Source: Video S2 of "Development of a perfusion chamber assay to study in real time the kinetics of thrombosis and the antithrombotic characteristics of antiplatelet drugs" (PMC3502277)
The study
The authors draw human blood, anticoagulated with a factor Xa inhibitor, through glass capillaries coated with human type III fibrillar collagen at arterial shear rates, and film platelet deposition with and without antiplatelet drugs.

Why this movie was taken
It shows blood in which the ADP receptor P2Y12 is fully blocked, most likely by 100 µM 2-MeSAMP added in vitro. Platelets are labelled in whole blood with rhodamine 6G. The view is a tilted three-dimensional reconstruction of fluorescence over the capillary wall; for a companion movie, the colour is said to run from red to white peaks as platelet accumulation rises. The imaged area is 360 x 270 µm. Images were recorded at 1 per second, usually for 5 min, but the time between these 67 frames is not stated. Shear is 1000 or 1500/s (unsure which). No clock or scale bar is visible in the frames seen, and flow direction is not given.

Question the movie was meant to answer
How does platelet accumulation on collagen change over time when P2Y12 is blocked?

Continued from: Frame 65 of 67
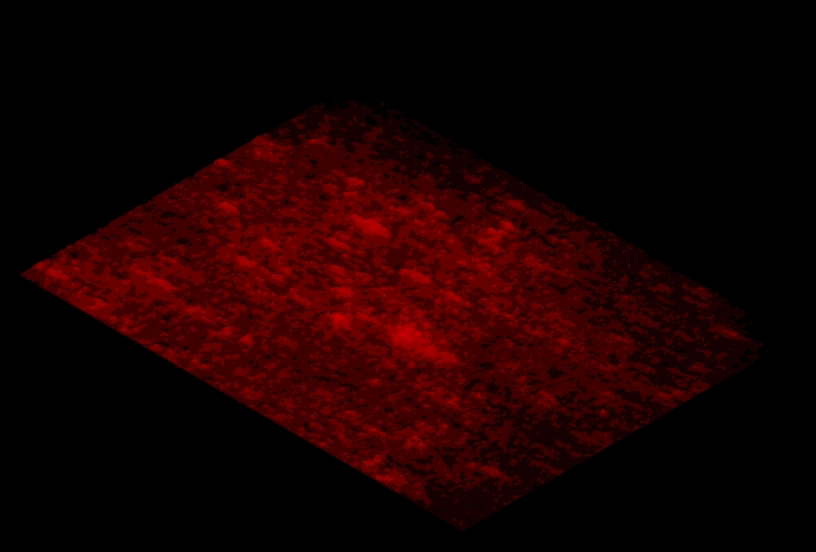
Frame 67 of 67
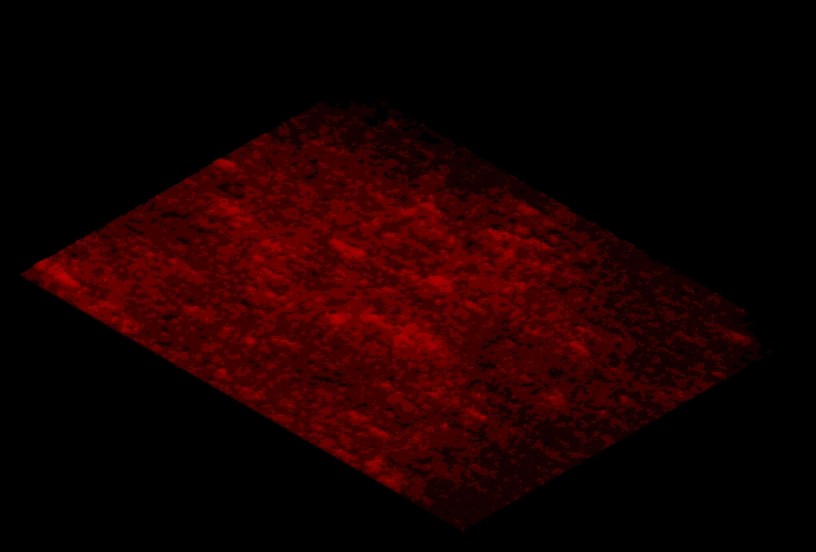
The platelet layer ends as it has behaved since about frame 31, still shedding and regathering aggregates without building height. The long-lasting central aggregate now fails in stages: its tail is gone by frame 66 while the body holds, and by 67 the body has flattened into a broad, dim patch at the same site. The deposit that brightened toward the head end by 65 persists through 66, then vanishes. Another mid-field deposit creeps roughly 10 µm tailward and survives, and a small deposit toward the head end gains a neighbour.

Losing the tail and then the top while the base stays suggests that platelet–platelet bonds give way before collagen adhesion, as at frame 28. Overall, P2Y12-blocked platelets adhere, form early mounds, lose the tallest by frame 31, then turn over as a low layer. In the companion movie of untreated blood the mounds keep their sites and grow to the end, which fits P2Y12 sustaining αIIbβ3 cohesion rather than first adhesion. One movie of each, perhaps from different donors, makes this a strong contrast rather than proof.

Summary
Human platelets in flowing blood adhere to type III collagen, a model of an exposed artery wall. From other work, VWF–GPIb captures platelets, collagen receptors activate and hold them, and αIIbβ3 links them together. P2Y12 normally sustains that linkage and is blocked here. Only frame numbers give timing.

The wall carries no resolved platelets through frame 11. Discrete bodies appear at frame 12, persist and spread by 16, and become mounds by 20. From 23 some aggregates slide tailward, probably downstream, while total signal still rises to a peak near frame 26. The two tallest mounds vanish by frames 28 and 31, leaving low patches. From 31 to 67 small aggregates gather, creep, stretch and disperse on a persistent low layer. A partial regrowth peaks near frame 42, reaching under a third of the earlier bright area, then fades.

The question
With P2Y12 blocked, platelet accumulation rises, peaks, and falls to a fluctuating plateau. The companion movie of untreated blood behaves differently: accumulation climbs to the end, and essentially every mound is still at its site four frames later. Here, 97% of mounds at frame 17 last four frames, 66% of those at frame 23, and roughly half to four-fifths of later ones. Platelet adhesion therefore survives the block, while stable growth fails. Other work agrees: P2Y12 blockers shrink thrombi on collagen and increase embolisation at arterial shear (PMC2853564).

The movie cannot give rates, because frame spacing is unknown. Field-wide brightness steps, such as the one at frame 54, limit measurement of total accumulation. One movie per condition, possibly with different donors and shear, cannot show how much of the instability is due to the drug.

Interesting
1. Aggregates travel as units, moving about 25–40 µm in one or two frames and sometimes fusing (frames 23–26, 57). Weak basal bonds may let them slide or roll over adherent platelets. Untreated mounds show almost no such movement. I am fairly sure of the movement, less of the mechanism. Sparse labelling of platelets and faster confocal imaging would distinguish sliding from upstream loss with downstream addition.

2. Mounds lose their bulk while a base remains (frames 28, 67), suggesting that platelet–platelet bonds fail before collagen adhesion. Confidence is moderate, as the base could be re-covered between frames. Stepwise shear increases, with αIIbβ3-activation and GPVI labels, could locate the break.

3. Mounds after frame 31 never regain the earlier height, yet they keep turning over. In the companion movie with aspirin plus a lower dose of the P2Y12 blocker, mounds also build and are lost, but the remaining layer then changes much less. Thromboxane A2 may therefore drive the repeated regathering here. Confidence is low, as donor, dose and brightness may differ. Adding aspirin, or a P2Y1 blocker, to half of the same blood sample would test this.

